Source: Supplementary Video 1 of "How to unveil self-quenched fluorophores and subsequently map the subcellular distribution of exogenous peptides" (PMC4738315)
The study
The authors use confocal fluorescence microscopy of living cells to ask where cationic cell-penetrating peptides (short arginine-rich sequences that enter cells) are located, and how well the fluorescence of a labelled peptide reports its local amount. They vary the ratio of fluorescent peptide to its non-fluorescent acetylated analogue.

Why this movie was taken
It follows the same living cells after non-fluorescent peptide is added. Unfixed MA-104 cells (monkey kidney epithelial cells) were incubated for 10 min with 1 µM Fluo-Arg9 (nona-arginine carrying fluorescein, green) and rhodamine-labelled Lectin WGA (red; binds cell-surface glycans, used to mark the plasma membrane), then washed three times. At t = 0 a large excess (19 µM) of unlabelled acetylated Arg9 was added. Cells were kept at 37 °C under 5% CO2. Single panel, two-colour overlay; the printed clock runs from 00:00 to 30:00 min over 361 frames (about 5 s apart if evenly spaced). Scale bar 20 µm.

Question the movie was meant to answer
After unlabelled peptide is added, does the green signal change in brightness or distribution, and if so, where and when?

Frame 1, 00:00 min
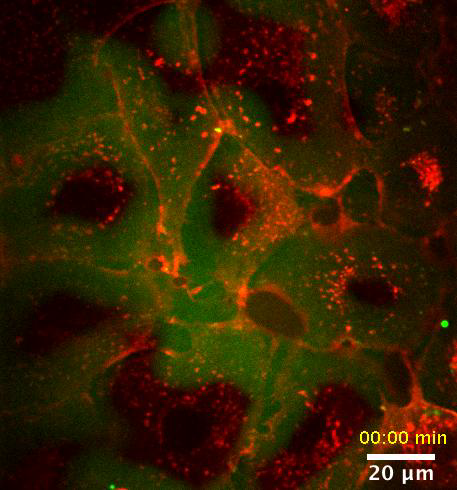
These kidney epithelial cells form a contacting layer whose anionic surface, rich in glycans such as heparan sulfate, attracts cationic Arg9. In other work, R9 and related peptides reach the cell interior by endocytosis or by direct membrane crossing, and quenching makes fluorescein-labelled peptide hard to quantify (PMC5107916). Crowded fluorescein quenches itself and acidic endosomes dim it further, so weak signal need not mean little peptide. The excess acetylated Arg9 could displace Fluo-Arg9, dilute it and relieve quenching, or raise total peptide enough to open a new entry route.

At time zero, WGA traces cell borders and junctions, but it also marks many puncta, some ringing rounder dark areas that are probably nuclei, so part of the lectin has probably been endocytosed. Fluo-Arg9 gives a weak, diffuse haze with little enrichment along borders. The haze covers most junctions and stops short of many cell centres. Several peptide-dark patches are wider than the lectin-poor nuclear areas, and one near the top crosses a border, so they are not simply nuclei or whole cells. They may be areas beneath cells that peptide has not reached. One optical section cannot tell whether the haze is cytoplasm, surface-bound peptide or peptide left in the medium. The rare intense spots may be aggregates.

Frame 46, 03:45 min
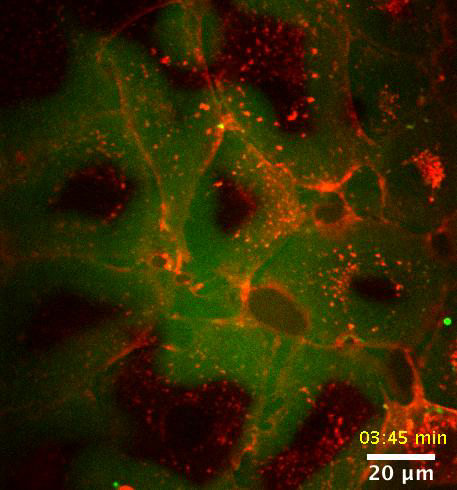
The cells have not yet convincingly responded to the excess acetylated Arg9. Over nearly four minutes Fluo-Arg9 stays dim and diffuse, with no lasting brightening along WGA-marked borders, no new peptide-rich puncta and no filling of the dark patches over cell centres. The haze rises by about a tenth, but mostly across one half of the field and mostly in the first two minutes, without following cell borders; the field also drifts slightly, so a change of focus or illumination is the likelier cause. The main borders stay continuous and the WGA puncta keep their arrangement, so there is no sign of gross membrane damage. A lectin-rich wall between two adjoining pockets on the right begins to lean and thin at its base.

Mixing competitor with surface-bound peptide could act within seconds to minutes, so an abrupt, large loss or relief of quenching is not supported here. Smaller opposing effects could still cancel: displacement lowers the signal while reduced self-quenching raises it. The added peptide may also still be diffusing to the cells and building up on their glycans, so a slower, threshold-like response remains possible.

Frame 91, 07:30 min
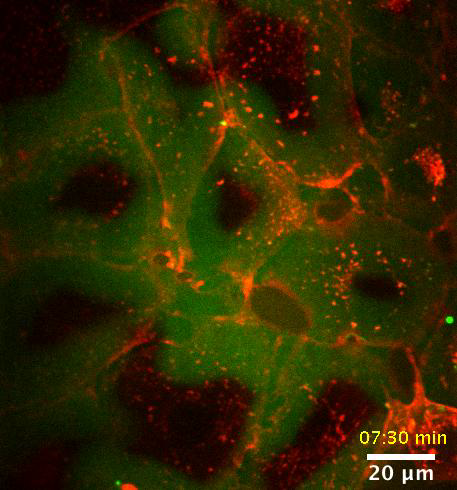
The cells show no peptide response after seven and a half minutes in excess acetylated Arg9, but one part of the layer is already remodelling. The lectin-rich wall between the two right-hand pockets tilts steadily, so the smaller pocket widens at its neighbour's expense, and the wall's lower end is coming loose. This could be peptide acting on membrane or adhesion, or ordinary junction movement; without a control the two cannot be told apart.

Fluo-Arg9 keeps the same dim haze, neither lost from the cells nor brightening along WGA-marked borders, and WGA puncta gain no obvious peptide signal. Most puncta keep recognisable positions, and the rest of the cell outlines hold.

The largest dark patches hold many WGA puncta, and one encloses a rounder, darker area that is probably a nucleus, so each patch extends well beyond the nucleus it covers. The even lack of Fluo-Arg9 there argues that the cytosol above is not detectably filled either.

The persistence argues against fast, large-scale unquenching or displacement. A slow build-up of total peptide remains possible, but nothing here yet shows it.

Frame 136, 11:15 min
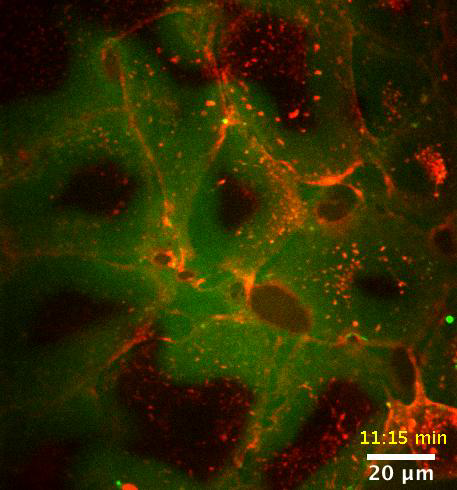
The cells now show their first clear response, and it is centred on openings along their borders. Rounded, WGA-rimmed pockets swell or clear beside several junctions: an oval one becomes clear in the upper-left border by about 10 min, small neighbours at the central junction widen, and another appears beside the large central pocket. The wall between the two right-hand pockets has detached at its lower end and shortens, so these spaces are joining. The pockets are peptide-poor, and the large one carries a diffuse WGA signal inside, so they are probably fluid-filled spaces between or above cells, vacuoles or blebs; one optical section cannot separate these. Without a control, imaging stress or normal remodelling remains possible.

In the last half minute Fluo-Arg9 begins to rise in narrow rings around these pockets, by about a quarter at the upper-central junction, while haze farther away gains only about 5% and the large pocket itself darkens slightly. This is early relief of quenching or local build-up where acetylated Arg9 may first gain access. The dark patches over cell centres stay unfilled, and a few faint peptide-rich specks accompany WGA-marked membrane.

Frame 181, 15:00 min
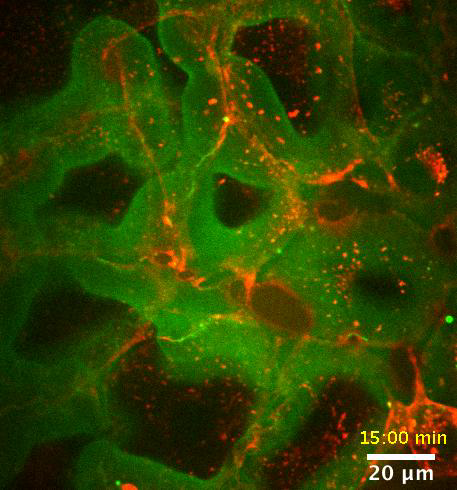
The cells turn the small rings of Fluo-Arg9 around junctional pockets into spreading fronts. By 12:00 the peptide brightens around the pockets at the central, upper-central and upper-left junctions and faintly along the border network. From about 12:30 these rims move outward as smooth lobes, the upper-central one at roughly 3.5 µm/min, and by 15:00 they cover much of the layer and advance into dark patches. Areas that already held haze brighten by about a third to a half, with more at the fronts, and thin peptide-rich lines emerge along several borders. WGA signal stays constant, so focus or lamp changes are unlikely causes. No labelled peptide was added, so acetylated Arg9 entering at the openings and relieving self-quenching is the simplest reading, though redistribution into the section could look similar.

The lobes span WGA-marked borders, so they are unlikely to be filling of one cell's cytosol. They may be peptide-bearing surfaces or spaces above or below the cells. WGA puncta hold position, and the patch in the right-hand cell stays dark. The loosened wall between the right-hand pockets has shrunk to a stub, leaving one larger peptide-poor space.

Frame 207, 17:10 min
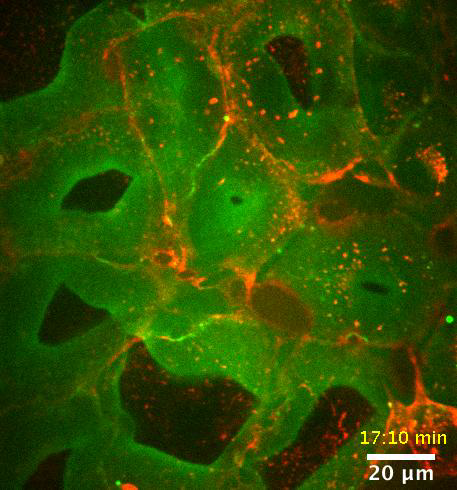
The layer's peptide-rich lobes keep expanding and now merge, closing in on the dark areas from the junctions toward the centres. The two upper lobes meet around 16:00, and the seam between them becomes a broad, brighter band with no lasting WGA-marked wall. Separate membrane-bound blebs are therefore less likely than a continuous space or sheet. One possibility is peptide spreading in the narrow cleft beneath cells, either binding as it goes or following membrane that loosens from the glass, with the dark patches being the last zones reached. Swelling that brings more of each cell into the optical section remains an alternative.

The central patch shrinks steadily to a speck, while larger ones become sharp-edged polygons. WGA puncta and borders hold position as the fronts pass, so the lectin-marked structures are not being swept along.

The right-hand patch has narrowed to a slit while the nucleus-like gap in WGA above it keeps its size, so the patch is not the nucleus itself. Fluo-Arg9 concentrates around the central closing patch, to about 1.4 times the general haze, and stays bright at one lower-left junction, but no nuclear or nucleolar filling indicates cytosolic entry yet.

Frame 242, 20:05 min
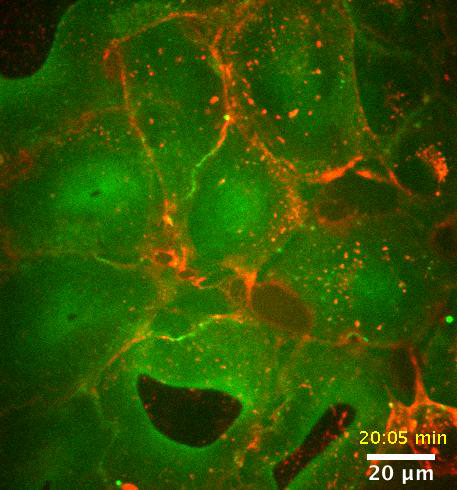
The peptide front is finishing its inward sweep, closing one dark patch after another. The central and right-hand patches are gone by about 17:50 and the upper-right one by about 19:00. The two left-hand patches shrink to specks, and the lower ones round up or narrow and pull back from the junctions. Closure toward separate interior points fits entry from the borders into a narrow space under the cells, probably as peptide saturates binding sites or the basal surface loosens.

A Fluo-Arg9 glow gathers around each closing point, strongest in the central cell, where it peaks at about 17:40 and is already fading. The layer behind dims most where fronts had just met or passed: by about a quarter in the seam between the former upper lobes and a tenth in the band above the lower patch, but hardly at all farther to the lower left. One possibility is that acetylated Arg9 displaces Fluo-Arg9 and concentrates it ahead of the front. The layer still stays well above its level before the response, so a lasting part of the brightening could be relief of self-quenching.

The rounded glows are not convincing nuclei: they lack sharp rims or nucleoli and arise where patches close. WGA puncta hold position, and the oval pockets remain dimmer than their surroundings.

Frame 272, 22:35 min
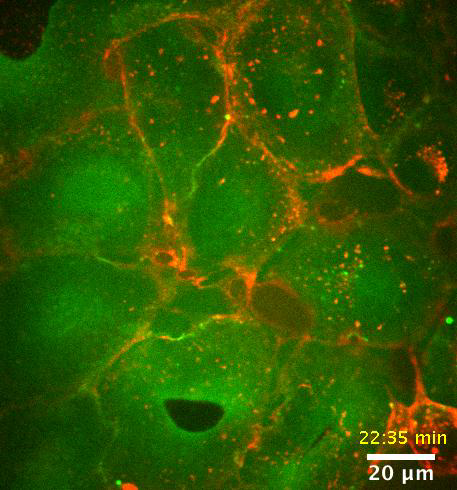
The front goes on closing the last dark patches, and the glow at each closing point proves temporary. The large lower patch shrinks at about 2–3 µm/min per edge, the slit beside it narrows almost to nothing, and the left-hand specks vanish by 20:30. Free peptide would diffuse such distances in seconds, so binding to surface sites or gradual loosening of the basal surface probably sets the pace.

Behind the front, the central glow flattens into its surroundings and the left-hand glows fade and spread, while Fluo-Arg9 stays bright around the patch still closing. This argues against stable nuclear accumulation. Meanwhile a diffuse rise begins nearly everywhere, including inside the large pocket and the unclosed upper-left patch, while WGA stays constant. Labelled peptide released into fluid could do this, as could out-of-focus light or drift in the green detection.

In the right-hand cell, some Fluo-Arg9 puncta among the WGA puncta brighten from about 20:50, clearest from about 21:40; their number does not rise. They may be endosomes where mixed-in acetylated Arg9 relieves self-quenching, although pH rise or new peptide arrival is possible. Borders hold, and the pockets stay dimmer than their surroundings.

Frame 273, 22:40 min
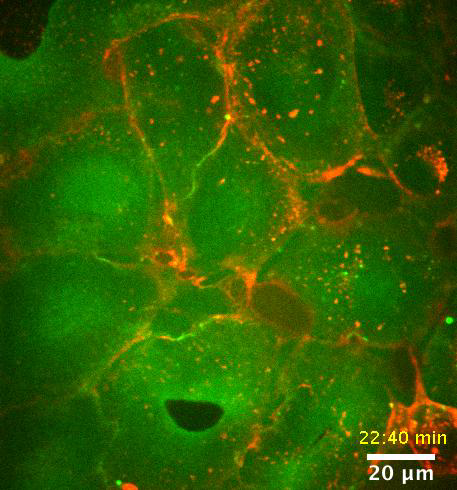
The cells show no new response over these five seconds; the slow closure simply continues. The large lower patch is perhaps a fraction of a micrometre smaller and the neighbouring slit slightly shorter, about what the earlier rate predicts. Fluo-Arg9 appears about 7% brighter, but by nearly the same proportion in haze, pocket and unclosed patch, with WGA unchanged, so this step is illumination or detector flicker rather than biology. The signal stays highest around the closing patch and does not flood across it, as a sudden rupture or freely diffusing peptide might, which still fits a front paced by binding or gradual membrane loosening.

Peptide-rich stretches of the central and lower borders keep their shape, so that peptide is probably held in membrane or junctional folds. The oval pockets stay dimmer than their surroundings, and small shifts of puncta in the lower cell are probably vesicle motion.

My argument against nuclear accumulation was too firm: the two left-hand glows remain broad, rounded and near cell centres, so out-of-focus nuclei or peptide in thicker cytoplasm cannot be excluded.

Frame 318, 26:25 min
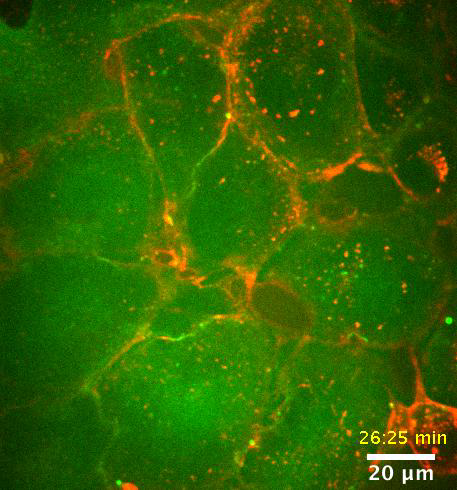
The cells complete most of the sweep: the peptide front closes the large lower patch, and the Fluo-Arg9 gathered there begins to disperse. The patch shrinks at roughly 2–4 µm/min per edge, is a speck by 24:30 and is gone by about 24:50, leaving a compact glow that peaks near 25:15 at about 1.5 times the surrounding haze. It then broadens and loses about a tenth in the next minute, far slower than freely diffusing peptide would. Membrane-bound peptide spreading sideways probably explains this, though bleaching or loss to the medium could contribute. Only a shrinking remnant persists at the upper-left edge.

The diffuse signal keeps rising across the layer, inside the large pocket and in that remnant until about 25:50, with WGA constant. Part of it may be labelled peptide freed from crowded sites into fluid, but a drift in green detection cannot be excluded.

The left-hand and central glows flatten too, weakening the nuclear explanation I reopened at 22:40; no nucleus or nucleolus stays enriched. Fluo-Arg9 persists in border lines and right-hand puncta, and one WGA-associated spot near the lower junction brightens sharply by about 23:30 and stays, suggesting local trapping. The pockets remain dimmer than the layer, though less so than before.

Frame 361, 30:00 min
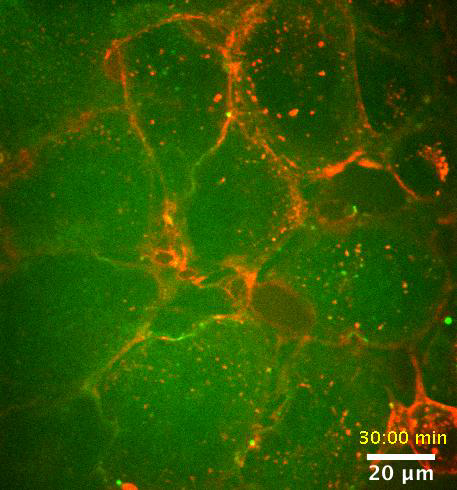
The cells settle into a more even peptide distribution, a little dimmer than at the peak but still clearly brighter than before the response. The last dark remnant, at the upper-left edge, closes only at about 29:15, and the lower cell's glow flattens into its surroundings by about 29:00. The haze fades by about a tenth, in the large pocket as well, probably from Fluo-Arg9 dispersing, displacement by acetylated Arg9, or bleaching. The upper-right cell fades more than its neighbour, so its border now outlines a darker area. No nucleus stands out, so nuclear accumulation remains unsupported.

Peptide still persists along several border stretches and in right-hand puncta. A small, bright Fluo-Arg9 arc appears at about 28:00 on the WGA-marked rim of the original small right-hand pocket, is full by 28:45 and stays, while the lumens remain dimmer than the layer. Local capture or unquenching in membrane could produce it, as could a drifting aggregate.

My earlier emphasis on peptide entering a basal space was too narrow: after washing, little free Fluo-Arg9 should remain, so the front could also mark acetylated Arg9 arriving from the junctional openings and unquenching label already bound. Without a control or axial sections, the movie cannot separate these.

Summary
Arg9 binds the cells' anionic surface, where crowding can quench the fluorescein label, so acetylated Arg9 could displace the labelled peptide, unquench it or change its entry. From 00:00 to about 11:00, Fluo-Arg9 stayed a dim haze, poorly matched to WGA-marked borders and absent from dark patches, many near cell centres, while pockets beside junctions swelled and the wall between two of them began to come away. From about 11:15, Fluo-Arg9 brightened first in rings around these pockets, then from about 12:30 as fronts spreading inward. By 17:10 the fronts had merged across much of the layer, and peptide-rich lines marked several borders. The patches closed between about 17:30 and 29:15, with a temporary glow at many closing points. A diffuse rise, seen even inside the large pocket, peaked near 25:50; by 30:00 the haze was slightly dimmer and more even. The main borders and most WGA puncta stayed in place. My preferred reading is that acetylated Arg9 reaches bound Fluo-Arg9 through openings between cells and spreads beneath them, relieving quenching and moving some label; entry into the cytosol is neither shown nor excluded.

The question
Yes, Fluo-Arg9 changed in both brightness and distribution, but after about 11 minutes. Where haze was already present, the displayed signal rose about 1.5-fold from 10:00 to 17:10, peaked near 1.65-fold and ended still about 1.5-fold brighter; it also spread into formerly dark areas and formed lines along some borders. No labelled peptide was added, and WGA stayed within about 2% from 11:15 on, so new label, a large focus change or a general gain change is unlikely. Relief of self-quenching on already bound label is the simplest explanation of the brightening, and the authors caption the movie as dequenching on the cell surface. The moving fronts and temporary glows suggest that displacement and redistribution act too. No nucleus fills convincingly. Single-plane imaging without a control cannot fully separate these, and drift in green detection could contribute to the late diffuse rise.

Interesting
1. The response starts around junctional pockets and closes on separate points at roughly 2–4 µm/min per edge, far slower than free diffusion. It may be a binding front in the narrow space beneath cells, or spreading as adhesions loosen. I am moderately confident it is basal. Axial stacks, interference reflection microscopy and an adhesion marker, with buffer-only and dose controls, would test this.

2. Lectin-rimmed pockets enlarge before the main response, and the wall between two right-hand pockets leans from about 3 min, detaches and shrinks to a stub by 15:00. The pockets stay dimmer than the layer but are not free of signal, and the large one holds diffuse WGA. They could be gaps between cells, vacuoles or blebs; confidence in a peptide effect is low. A membrane-impermeant dextran, axial sections and untreated cells would distinguish these.

3. Peptide puncta brighten in the right-hand cell from about 20:50, and an arc marks one pocket rim from about 28:00. These may be local unquenching in endosomes or membrane, or late capture; confidence is low to moderate. Fluorescence lifetime imaging would detect unquenching, while endosome markers and a pH-insensitive label would test the location and pH effects.

